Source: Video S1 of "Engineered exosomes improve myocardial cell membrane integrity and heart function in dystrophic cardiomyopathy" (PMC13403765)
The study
The authors work with DmdΔ4 mice, a model of Duchenne muscular dystrophy cardiomyopathy with a 4-bp deletion in exon 4 of the dystrophin gene. They test exosomes from mouse bone marrow mesenchymal stromal cells, coupled to a cardiac homing peptide (Exo-CHP), in these mice and in cultured cells.

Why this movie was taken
The text cites the video where it mentions primary cardiomyocytes derived from DmdΔ4 mice, used to test Exo-CHP with and without miR-21 knockdown. It appears to be a single transmitted-light view of cultured cells, with no evident fluorescent marker. Whether these cells are untreated or treated is not stated. The scale bar reads 100 pixels (label in Chinese), so real size is unknown. No clock is printed and the frame interval is not given; many of the 323 frames are repeats (about 203 distinct).

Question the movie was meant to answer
Not stated; probably, what do the cultured primary cardiomyocytes look like live, and do they show any movement or change over the recording?

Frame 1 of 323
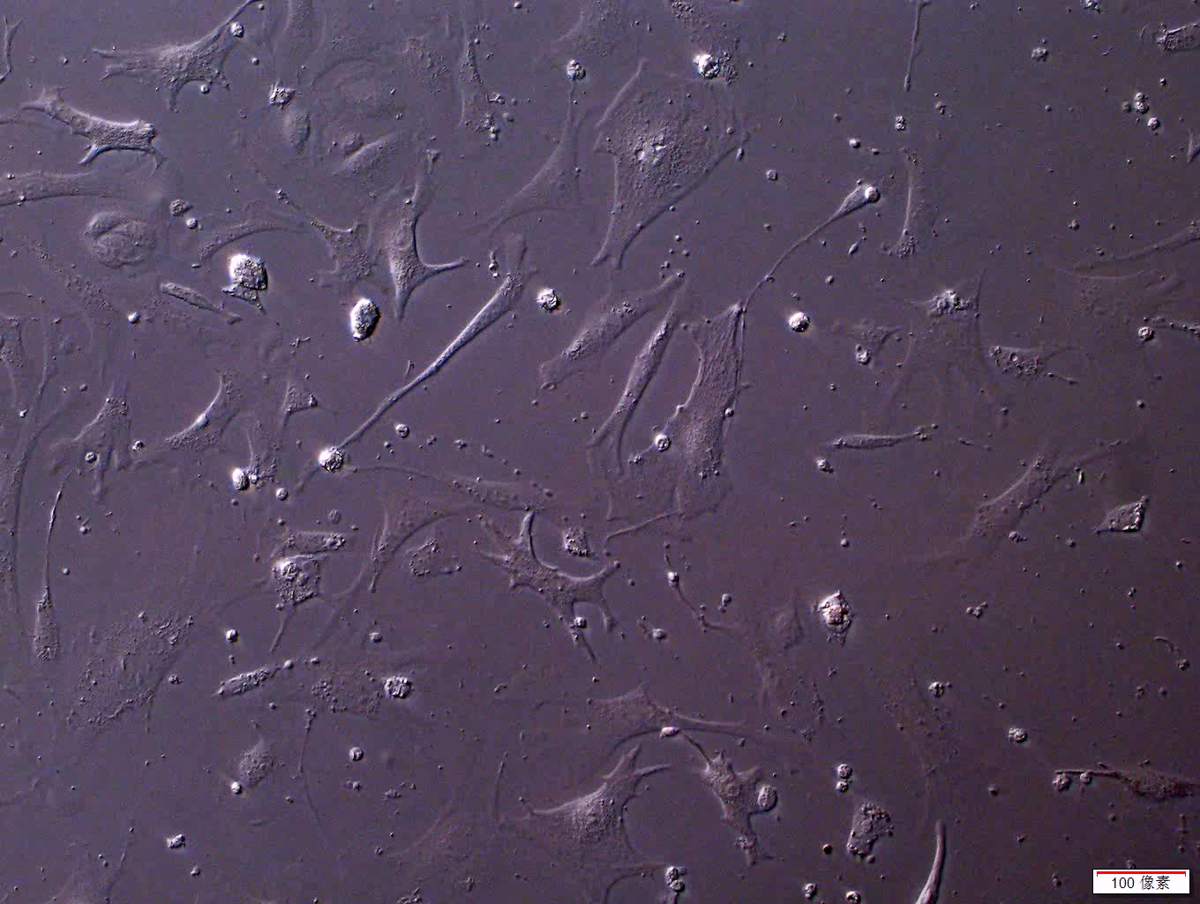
These are living heart cells, probably primary cardiomyocytes isolated from DmdΔ4 mice, attached sparsely to a dish. A cardiomyocyte normally contracts when an action potential lets calcium in, the sarcoplasmic reticulum releases more, and sarcomeres shorten; dystrophin couples the cortical actin inside to laminin outside, protecting the membrane from that strain. Without functional dystrophin, other work shows, the membrane becomes leaky, calcium handling fails and cells are easily injured. The study asks whether heart-targeted stromal-cell exosomes help such cells, and whether miR-21 matters; whether these cells were treated is not stated.

The surviving cells have adhered and spread individually rather than joining into a continuous sheet: some are broad, thin and granular, others spindle-shaped or star-shaped with long tapering processes anchored to the dish. Few contacts would limit electrical coupling, so any beating may be local and unsynchronised. Rounded, highly refractile cells and scattered small bodies suggest detachment, injury or death, probably partly from the isolation itself, so they cannot be pinned on dystrophin loss. Relief contrast shows no clear striations, and without a marker some spread cells could be cardiac fibroblasts, which commonly persist in such preparations. One still cannot show contraction; rhythmic, repeated shortening in later frames would be the strongest live evidence for cardiomyocytes.

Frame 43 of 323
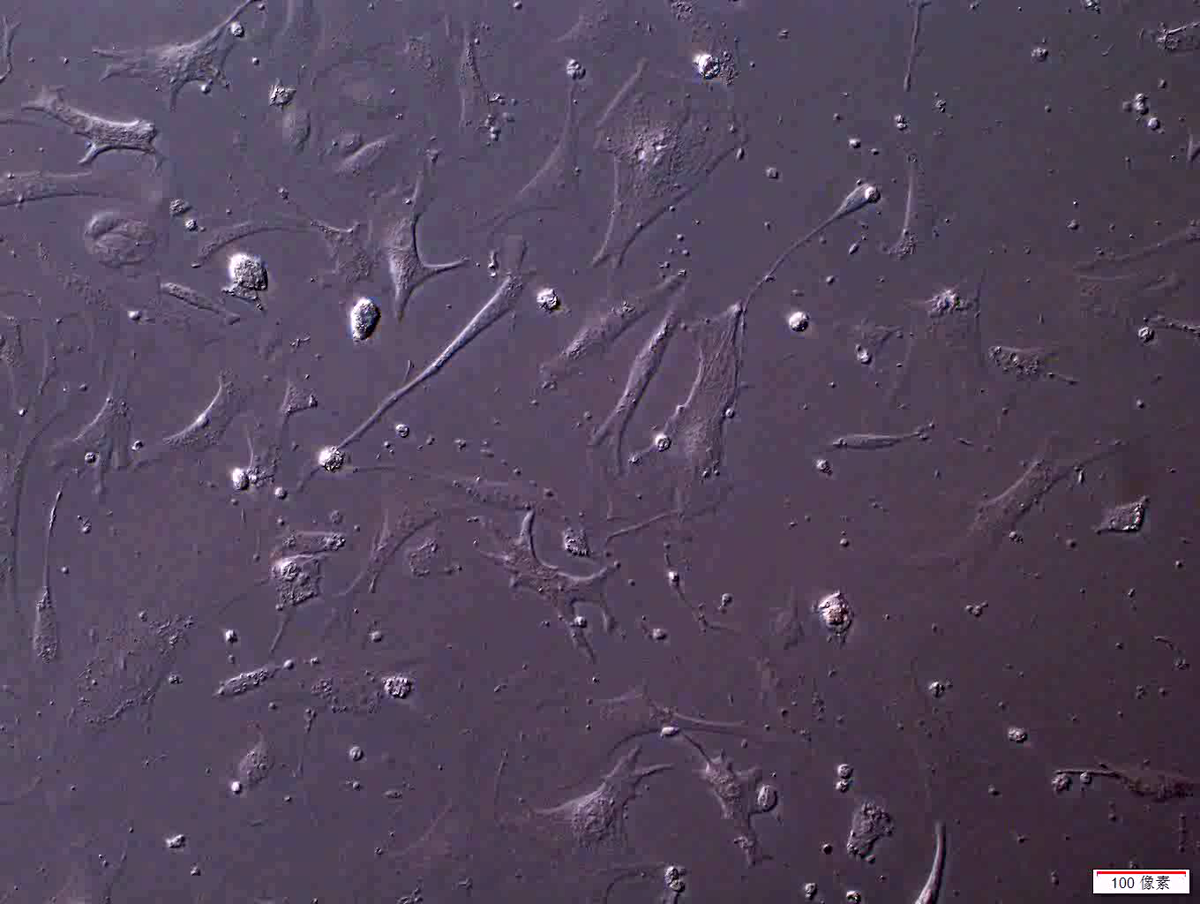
Several cells are beating, each alone, while most of the culture stays still. A blunt-ended, branched granular cell shortens six times (frames 7, 10–12, 18, 23, 37 and 40–42): its blunt end jerks toward the middle of the cell, the middle moves to meet it, and both relax within a frame or two. The movement is only about a pixel, roughly one hundredth of the cell's length. The central star-shaped cell twitches about every third frame, and a curved spindle cut off by the field edge about every fourth. The star-shaped cell beside the oval refractile cell is silent at first, then gives its first twitch at frame 36. A fan-shaped cell shows weaker jerks.

Repeated shortening and relaxation within one cell is very probably calcium-triggered sarcomere contraction, which fibroblasts do not perform, so these are probably cardiomyocytes that fire on their own. The long spindle-shaped cell, the large polygonal cell and the large rounded cells stay in place, so they may be non-contractile or quiescent. Faint lamellae reflect compression and not retraction.

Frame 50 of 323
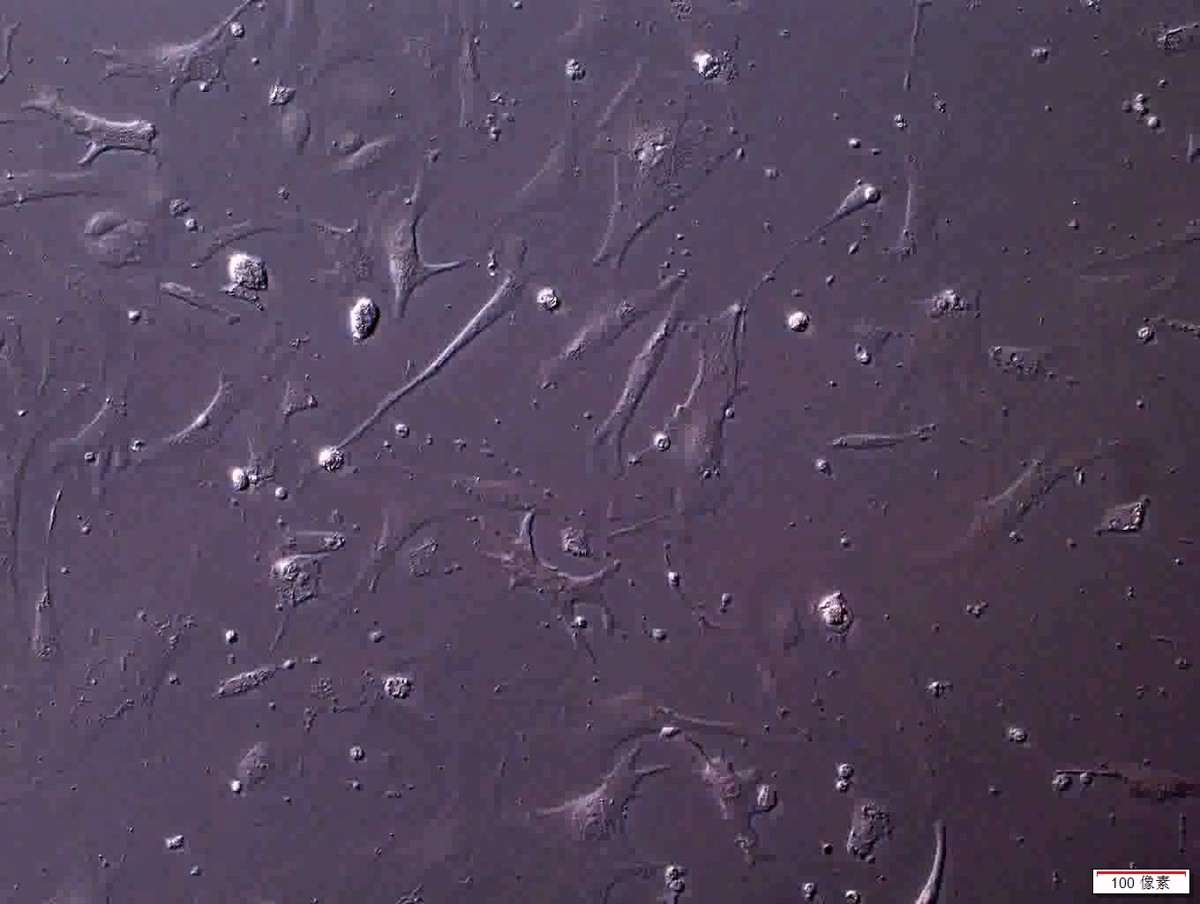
Beating now continues in only part of the culture. The central star-shaped cell still twitches near frames 43, 46 and 48–49, and the curved spindle at the field edge still rocks back and forth more weakly. The blunt-ended granular cell, active until frame 42, pauses for the whole interval, and the star-shaped cell beside the oval refractile cell also stays relaxed after its first twitch.

Such a pause shows that the granular cell does not keep strict time. It probably relies on its own unstable membrane and calcium cycling, and its silence while others beat argues against one shared trigger reaching every cell. Irregular rhythm is also common in isolated healthy heart cells, so it cannot be blamed on dystrophin loss.

The non-beating spread cells hold their tips and curvature. The broad, thin cells seem to lose granules and margins at the end, but this is abrupt loss of detail from compression, not lysis or lamellar retraction.

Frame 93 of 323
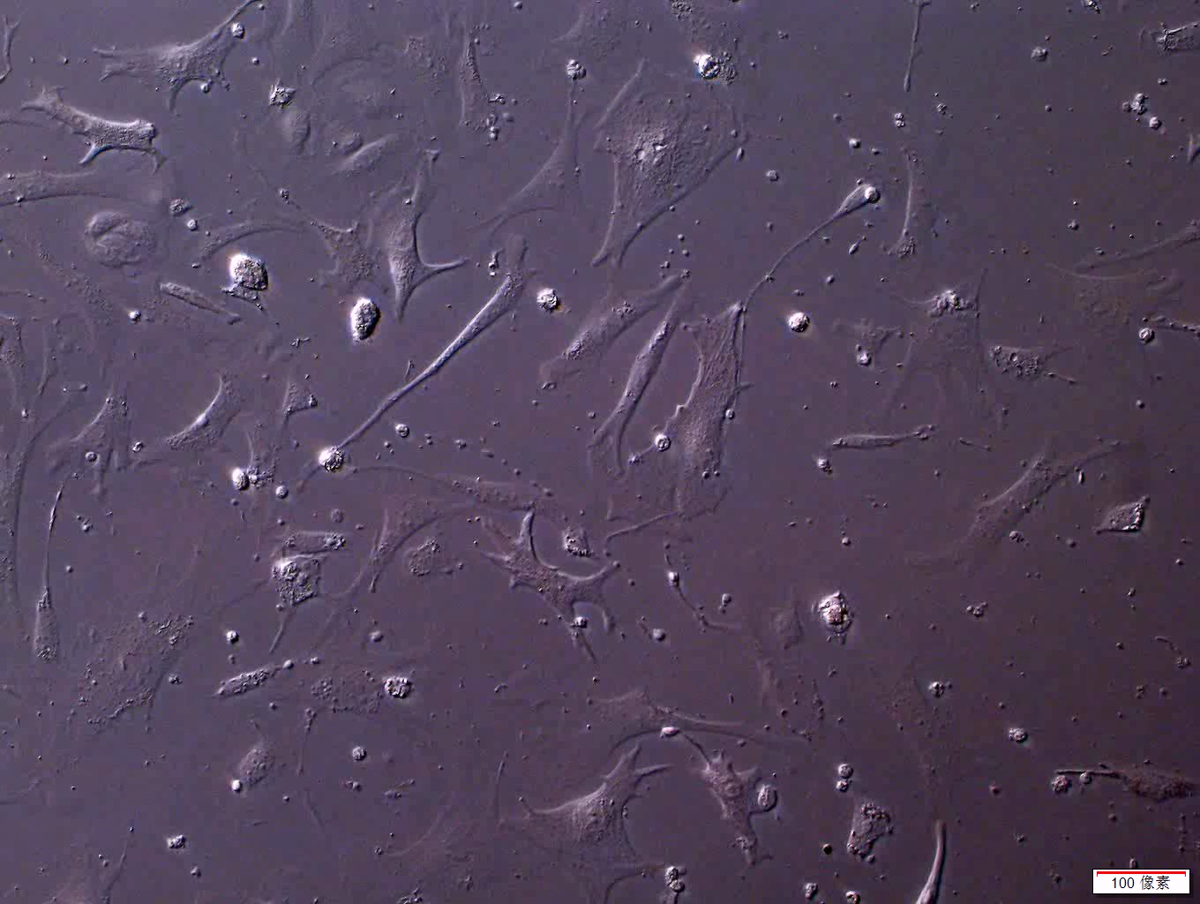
The star-shaped cell beside the oval refractile cell has settled into a rhythm: it twitches at frames 55, 64, 77 and 88 and starts again at 93, so about every five to thirteen frames. Each time its granular body shifts and its inward-bowed edge moves toward the open side by up to a pixel, then returns. The blunt-ended granular cell resumes after its pause (58, 64, 70–72, 79 and 88), the central star-shaped cell and curved spindle keep their faster rhythms, and the fan-shaped cell gives a few weak jerks.

The two slower cells coincide at 64 and 88 but not otherwise, so this looks like chance and not coupling. In other work, isolated mouse heart cells likewise beat at widely different intervals (PMC8178324). That fits cells whose membrane and calcium cycling set their own pace.

The broad, thin cells show granules and margins again in the same places as compression eases, so they neither lysed nor retracted. Many of these flat cells show no twitch, and some could be cardiac fibroblasts.

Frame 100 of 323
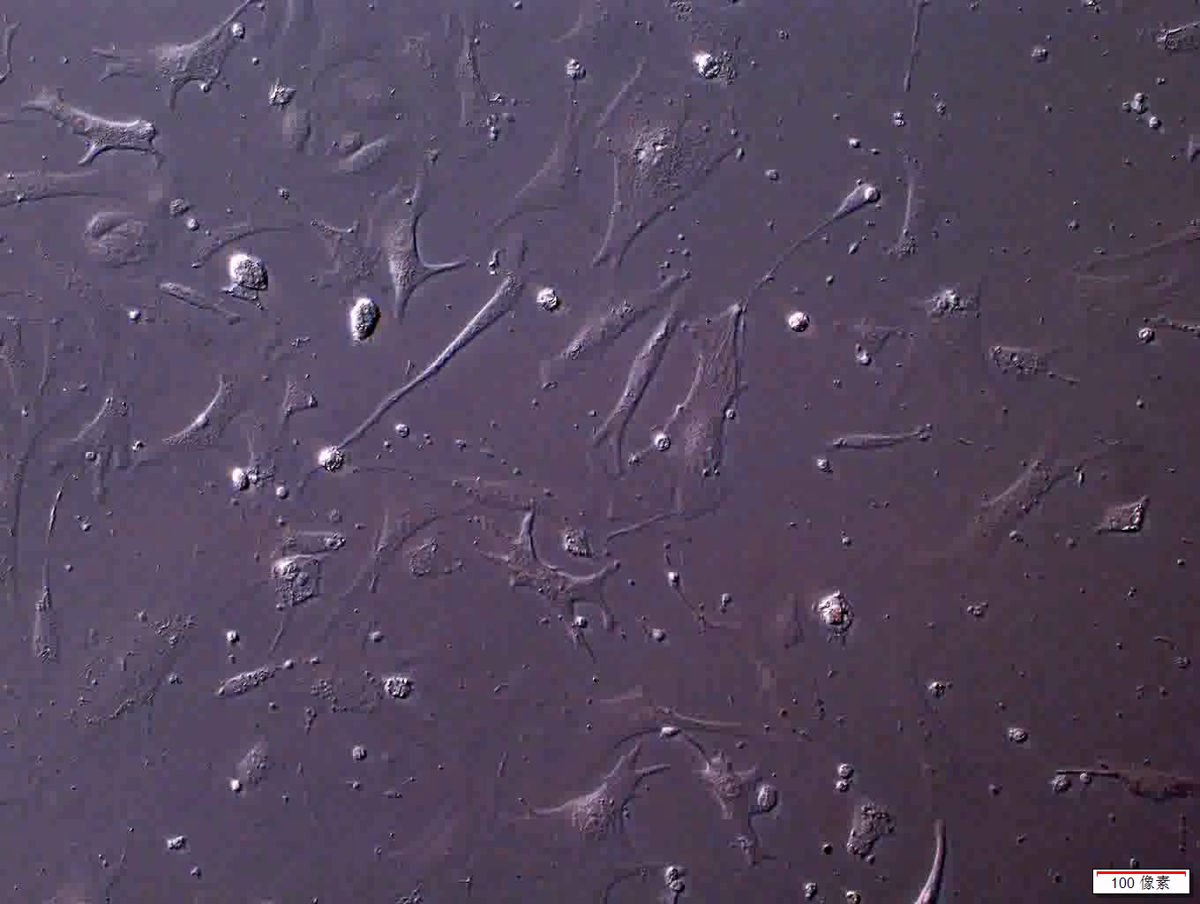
The beating cells keep separate times even over these few frames. The blunt-ended granular cell shortens sharply at frames 95 and 99, the star-shaped cell beside the oval refractile cell finishes one twitch at 93–94 and then rests, and the central star-shaped cell twitches at about 93, 96 and 99–100. Each shortening is brief, as expected if calcium rises and is then pumped away, letting sarcomeres relax.

The long spindle-shaped cell makes a useful contrast. Its thin process runs to a rounded, refractile body, and a contraction along its axis should tug that body or bend the process; both stay still, so any tension it carries is probably steady. It may be a fibroblast or a quiescent cardiomyocyte.

The inward-bowed margin of the broad cell reached by the teardrop-shaped cell's thread shifts outward at frame 100, a possible rare twitch. The loss of granules and margins in that frame across the whole field is compression, not synchronous lysis. No rounded cell shows new blebbing or swelling.

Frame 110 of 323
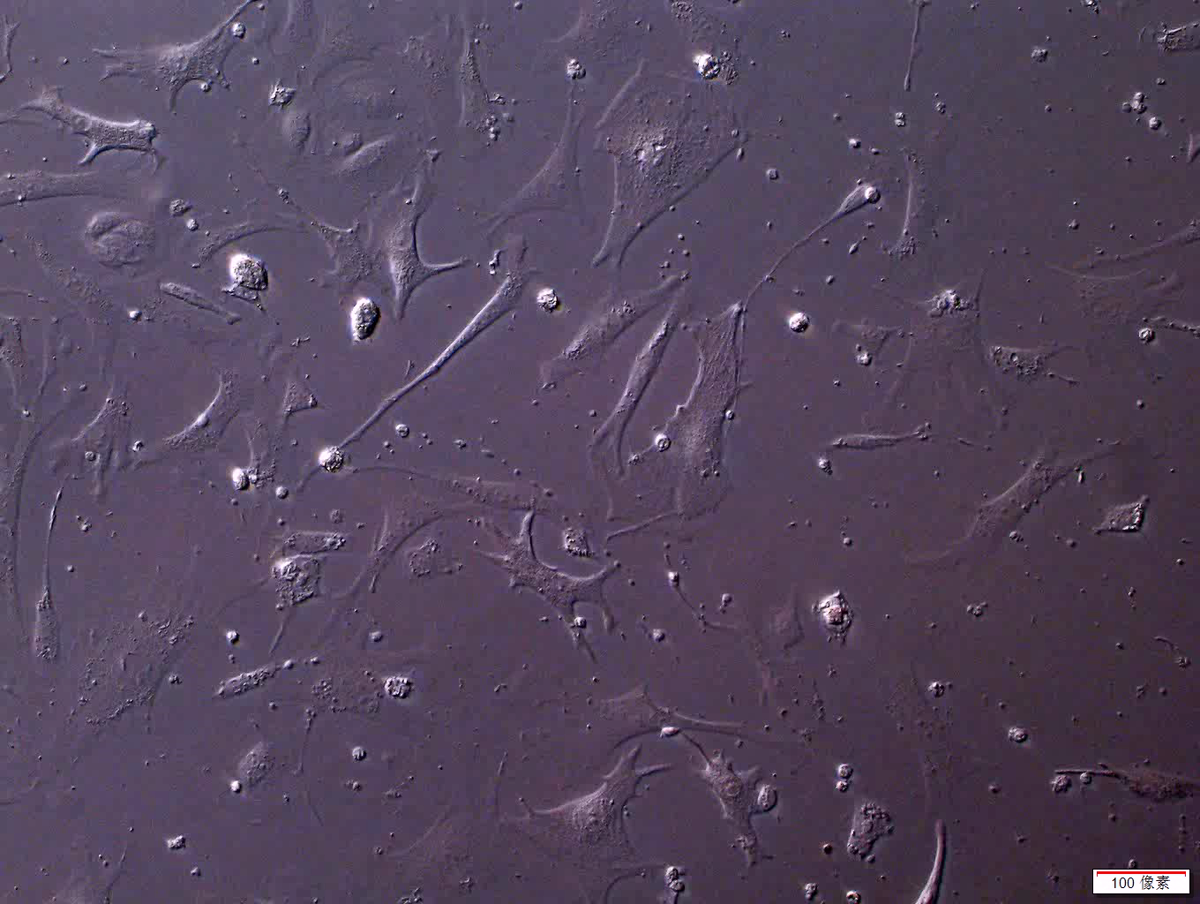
Beating continues sparsely: the blunt-ended granular cell shortens at frames 103–104, the central star-shaped cell keeps twitching every few frames, and the star-shaped cell beside the oval refractile cell shows a small movement near 109. The broad cell's margin, displaced at frame 100, is back by 104. Such a quick, reversible shift suggests an occasional contraction and not migration, which would leave the edge in a new place. The long spindle-shaped cell keeps its length and its contact with the rounded body at its tip.

With image detail back at the end, the broad, thin cells show their granules and margins in the same places. One refractile, granular body lies within a thin, star-shaped spread cell that is not beating, and the large polygonal cell has a similar bright cluster near its centre. These may be perinuclear vesicles or lipid, or debris resting on or taken up by the cell; relief contrast cannot tell which. Such cells are still adherent, so counting bright bodies as dying cells would overstate injury, and nothing here ties them to dystrophin loss or treatment.

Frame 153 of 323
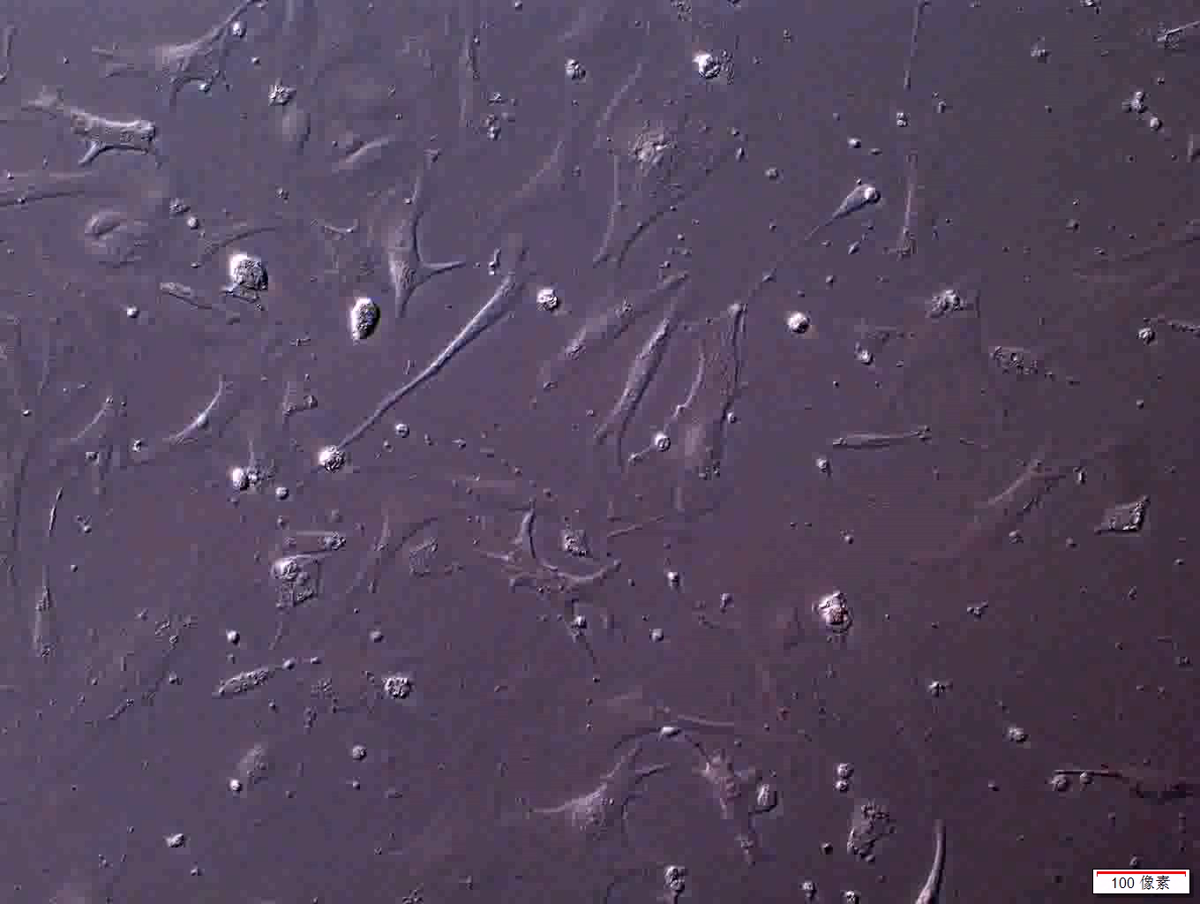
The independent rhythms persist. The blunt-ended granular cell shortens at frames 113, 125, 130 and 147, and the star-shaped cell beside the oval refractile cell at 117, 127, 139 and 150–152, a more even spacing of about ten to twelve frames. The central star-shaped cell and curved spindle beat several times for each of these. Cells in the same medium thus keep different rates, so a common chemical or temperature signal cannot alone set their timing.

The teardrop-shaped cell does not beat. Its thread-like process toward the upper tip of a broad, tapering neighbour seems to vanish by the end, but it fades piecemeal with fine detail across the field as compression worsens, while the cell body and the neighbour's tip stay put. A process severed under tension would probably recoil.

While detail was good, the broad neighbour showed faint streaks along its tapered end, probably actin bundles or membrane folds and not the repeating cross-bands of sarcomeres. Its identity remains open.

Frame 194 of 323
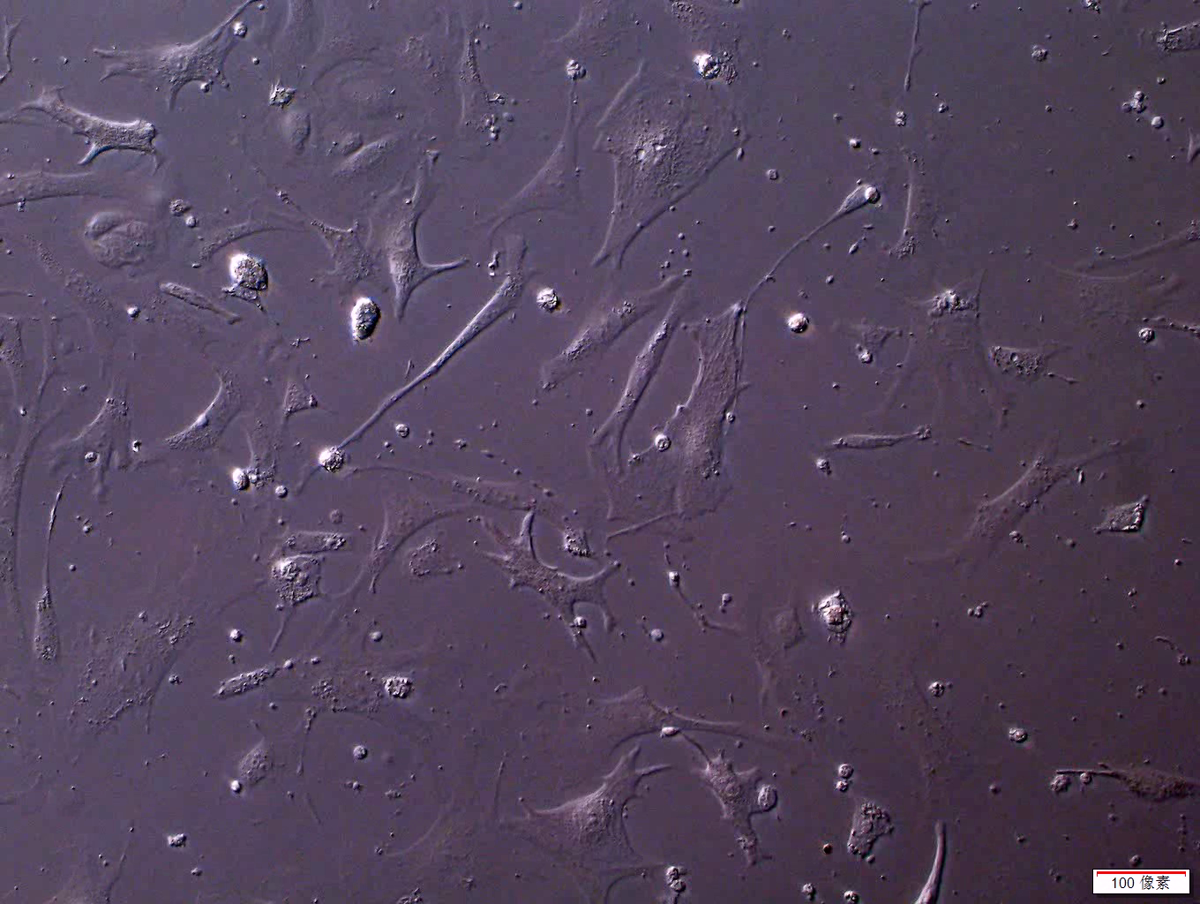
The blunt-ended granular cell beats four times at fairly even spacing (frames 155, 161, 168 and 174), then falls silent until the end of the interval. The star-shaped cell beside the oval refractile cell beats clearly at 183 and 190–192 during that silence. Pausing in one cell while another continues again points to separate pacemaking, and the granular cell's bursts and gaps probably reflect unstable calcium or membrane cycling within it.

The teardrop-shaped cell keeps its process: as compression eases, the thread returns along its old course to the broad neighbour's upper tip, so it neither broke nor retracted. It curves gently, so it is probably slack or pinned to the dish along its length. It could be an outgrowing process or a tail left by migration, and whether the two membranes join or merely touch is unresolved.

The broad neighbour also shows a wide, thin, granular skirt lying against or over the slender cell beside it. Small groups therefore touch here, but no beat passes between these neighbours; gap junctions cannot be seen.

